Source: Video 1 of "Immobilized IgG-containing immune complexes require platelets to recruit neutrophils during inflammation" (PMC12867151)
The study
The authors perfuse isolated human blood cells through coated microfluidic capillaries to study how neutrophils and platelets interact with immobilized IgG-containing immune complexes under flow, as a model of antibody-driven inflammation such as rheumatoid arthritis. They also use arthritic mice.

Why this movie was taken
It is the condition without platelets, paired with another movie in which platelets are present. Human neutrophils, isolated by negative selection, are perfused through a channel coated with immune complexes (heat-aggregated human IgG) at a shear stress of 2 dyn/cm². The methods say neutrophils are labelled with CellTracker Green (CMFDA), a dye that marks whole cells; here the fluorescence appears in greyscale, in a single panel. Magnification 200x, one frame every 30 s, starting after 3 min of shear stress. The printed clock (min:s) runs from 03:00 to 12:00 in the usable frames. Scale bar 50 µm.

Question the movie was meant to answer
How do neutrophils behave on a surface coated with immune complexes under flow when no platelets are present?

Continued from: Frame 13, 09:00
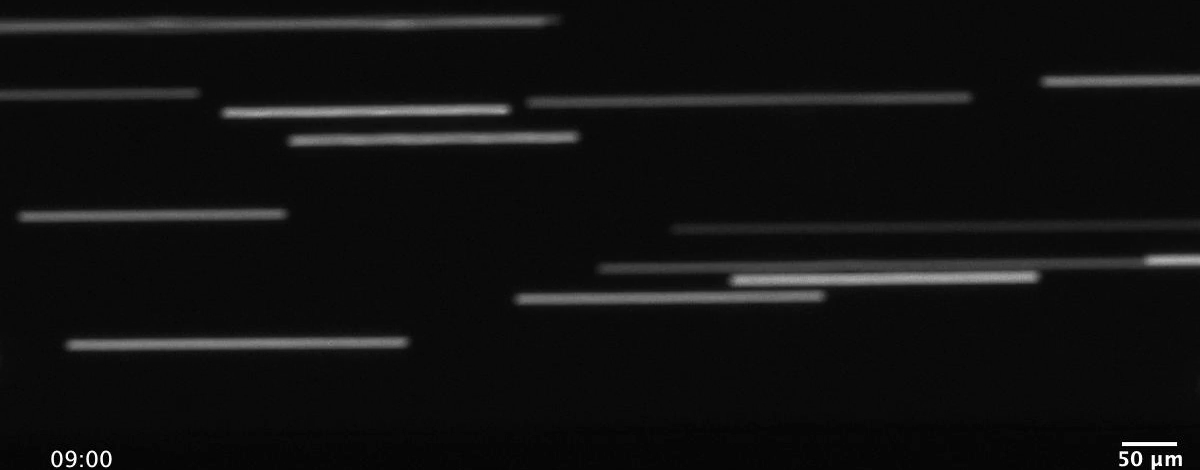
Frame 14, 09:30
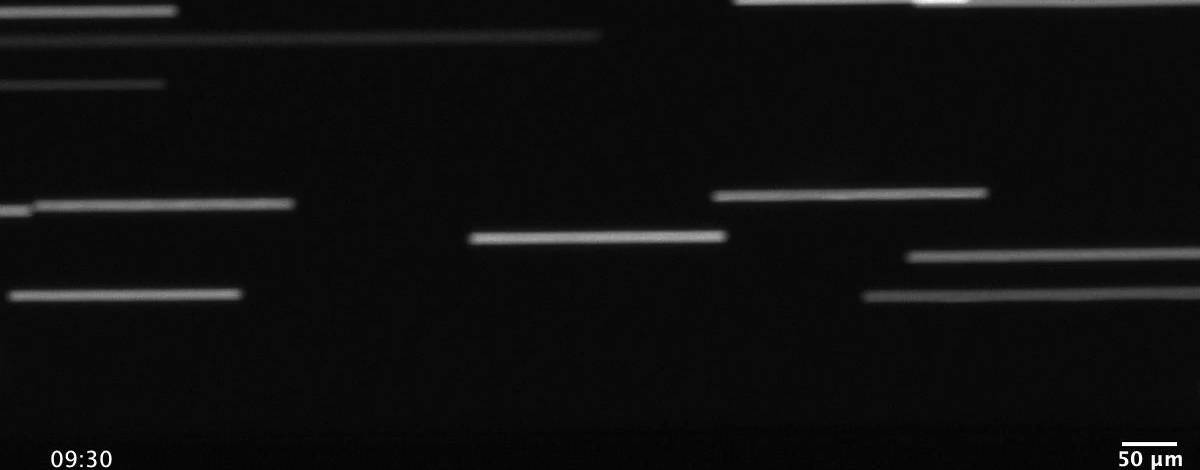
No neutrophil has been captured inside the field after 9.5 min of shear, but the faint glow at its edge remains beside the 08:30 body's position while every track has been replaced. Its persistence supports a neutrophil held on the immune complexes just outside the view.

About a dozen cells pass on new paths, and the short bright segment at the edge at 09:00 has gone, so it did not mark an arrested cell. Four complete tracks cover roughly 210–250 µm, the usual near-wall drift, with no sign of braking. The saturated stretch in the clipped pair of tracks at the field edge is about 50 µm long, several neutrophil widths. It lies where one track ends and another begins, so overlap explains it better than a stopped cell.

Longer perfusion does not give any one neutrophil more time on the IgG: the visible cells are continually replaced, so each probably meets this stretch of coating only briefly. Time mainly adds more chances for capture. That nearly all of them still fail fits FcγR bonds being too slow or weak to tether most passing cells, though actual wall contact remains unresolved.

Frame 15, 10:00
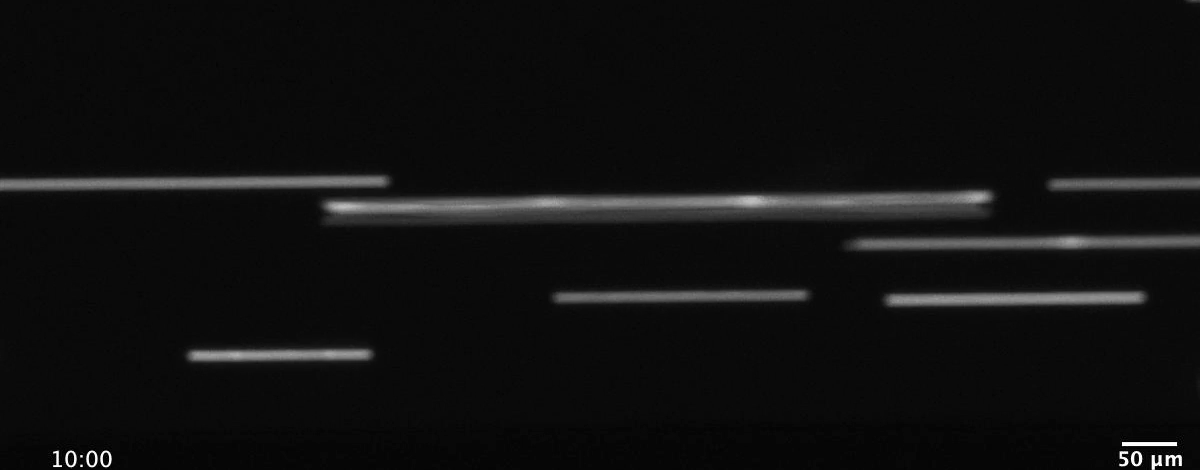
The immune complexes hold no neutrophil inside the field: the 09:30 cells have been replaced by about seven new tracks and the saturated edge stretch has cleared. The glow from the probable captive just outside the edge persists. One neutrophil covers only about 165 µm, the shortest complete track so far, while two others keep the usual 230–235 µm. Its fairly even signal shows no pause, but a short-lived FcγR–IgG drag is possible. A smaller cell riding closer to the floor would do the same. Slower flow near the channel's margin, probably its side wall about 70 µm away, is a weaker explanation, because cells equally close to it at 03:30, 05:30 and 06:30 covered 215–240 µm. One slow cell does not establish braking.

A fast group of at least two neutrophils leaves parallel strands that start and end together over about 605 µm, brightening every 185 µm or so. That is roughly 30% of the path, the same fraction as the weaving doublet at 07:30. A matching rhythm at different forward speeds is what shear-driven tumbling predicts, strengthening the view that these cells are loosely joined and turning in flow, out of FcγR's reach.

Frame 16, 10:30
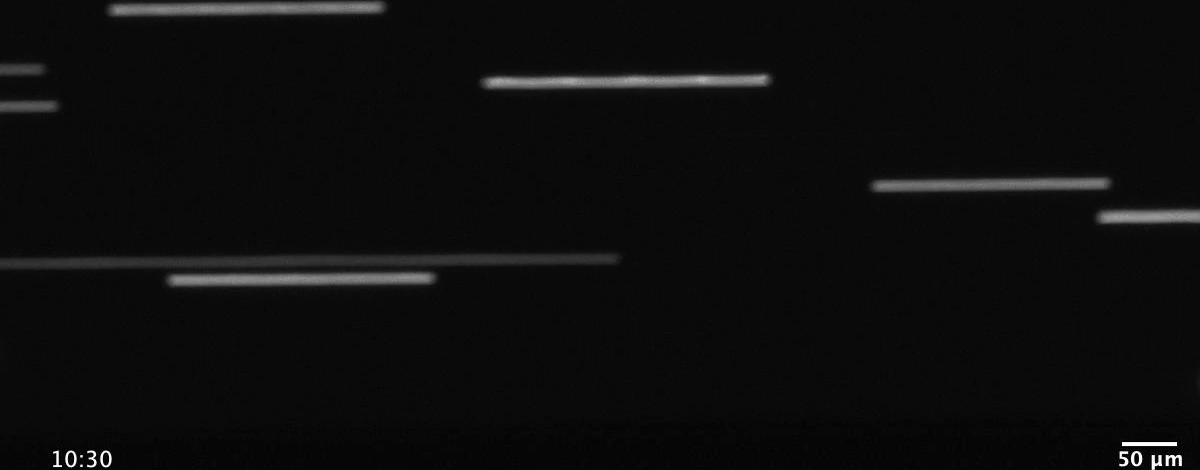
No neutrophil is held inside the field, although the stationary glow at its edge, first seen at 09:00, remains. About eight cells pass on new tracks, and the slow 165 µm cell from 10:00 is gone without a compact body left on its path or elsewhere in view. Any FcγR–IgG drag on it was therefore not the first step to arrest here. The four complete tracks cover about 215–260 µm, so the slowest cells are back at the usual near-wall drift, and that cell remains an isolated case.

One faint cell covers at least 560 µm, running alongside a bright one that covers only about 245 µm. Neighbours this close in projection but more than twofold different in speed are probably at different heights, the slower one nearer the IgG. Both paths stay straight, with no sign that the cells catch each other. No woven group is present, so the loose clumps remain intermittent and are not building up with time.

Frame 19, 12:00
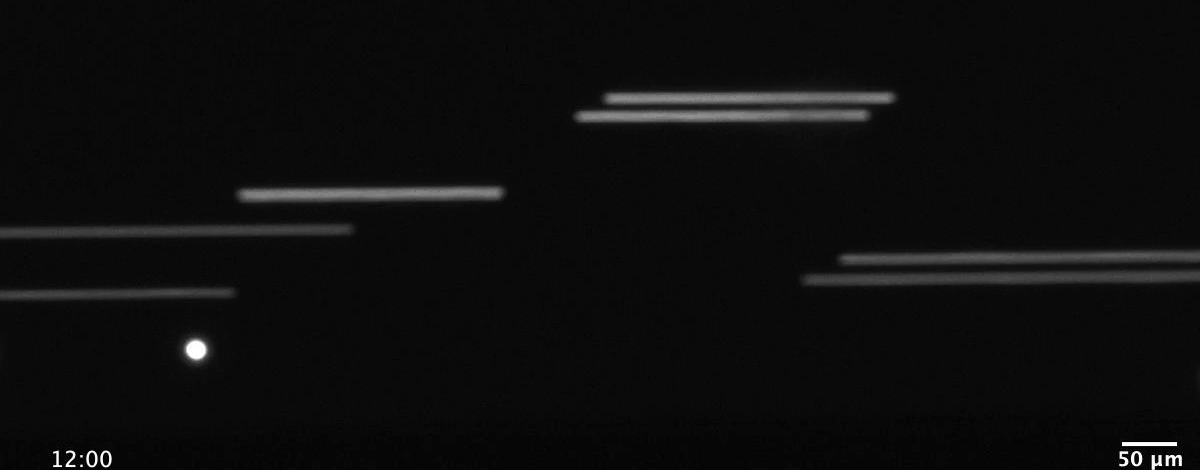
The immune complexes now hold a neutrophil fully in view. A compact, round, saturated body sits where none was held at 11:30. It moved less than its own width during an exposure in which neighbouring cells drifted about 240–265 µm, so it has lost at least nine-tenths of near-wall speed; very slow rolling would look the same in one exposure. FcγR binding to the clustered IgG is the likely bond, though nonspecific sticking or a damaged cell is possible. Glare hides any spreading. The glow just beyond the field edge also persists, so this is probably the second captured neutrophil.

At 11:30 a neutrophil on this same line covered only about 145 µm, the slowest so far. The held cell lies inside that track rather than beyond either end, so it is probably a different cell. Both lie roughly 75 µm from the channel's margin, but earlier cells at a similar distance kept 215–240 µm, so slow flow at the side is a weak explanation. A locally stickier coating is possible; two cells cannot show it.

About seven other neutrophils still pass freely at ordinary speeds. Capture by immune complexes without platelets is therefore possible but rare: two probable arrests against well over a hundred sampled tracks.

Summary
Neutrophils carry low-affinity Fcγ receptors that recognise clustered IgG, but under flow those bonds must form during a brief wall contact and then withstand drag. From 03:00 to 11:30 nearly all neutrophils passed over the immune complexes: each frame held a new set of motion-drawn tracks. The slowest usually measured about 210–250 µm, probably free drift near the floor, while faster cells probably travelled higher, beyond receptor reach. This range did not shift steadily downward, so longer perfusion brought no progressive braking. A compact body clipped by the field edge at 08:30 was probably the first captured neutrophil: from 09:00 to 15:00 a faint glow stayed beside its position. Woven or rippled tracks, clearest at 06:00, 07:00, 07:30 and 10:00, suggest small groups tumbling in flow, without building up. Isolated slow cells covered about 165 µm at 10:00 and 145 µm at 11:30. At 12:00 one round neutrophil was held fully in view, probably through Fcγ receptors, and it stayed within about 5 µm until 15:00, apart from small shifts shared with the channel's margin. From 13:00 very few cells arrived, so the last 2 min hardly test new capture.

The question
Without platelets, nearly all neutrophils flowed over the immune complexes without visible slowing, rolling or lasting adhesion. One firm arrest in view, a probable one at the edge and perhaps a fainter one beyond the opposite edge stand against well over a hundred sampled tracks. The paired movie with platelets is strikingly different: roughly 100 cells are already held at 03:00 and about 300 by 15:00, in growing clusters. Immune complexes alone are therefore a poor but not inert capture surface at 2 dyn/cm². The movie answers only partly why. Wall contact is not resolved, and contacts shorter than 30 s could be missed between frames. In other work, Jurkat cells expressing FcγRIIA bound immobilised immune complexes under flow, and co-expressed Mac-1 reduced that binding (PMC6265255), so receptor restraint on neutrophils could contribute alongside the missing platelet tether. Receptor involvement needs blocking or uncoated controls.

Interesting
1. Some neutrophils travel as woven groups (07:00, 07:30, 10:00). Residual platelets, adhesion molecules or preparation-induced stickiness could join them. Pairing is fairly certain; the cause is unknown. Stain for CD41, block PSGL-1 or Mac-1, and image cells before they enter the channel.

2. The arrest at 12:00 falls on the line of the slow 145 µm cell at 11:30, but inside its track, so these are probably different cells. Earlier cells equally close to the channel's margin kept ordinary speeds, which weakens slow side flow as the reason; locally denser IgG could favour binding. Confidence is low with two cells. Map flow with beads and IgG with a fluorescent antibody, then lower the shear and block FcγRIIA or FcγRIIIB.

3. The slow 08:30 cell shows nodes about 105 µm apart along each side, far more than one circumference. If each interval marks a turn, it was not rolling with grip and may have drifted just above the IgG. Confidence is moderate to low. High-speed imaging near the wall, with and without IgG, would measure rotation, height and contact time.

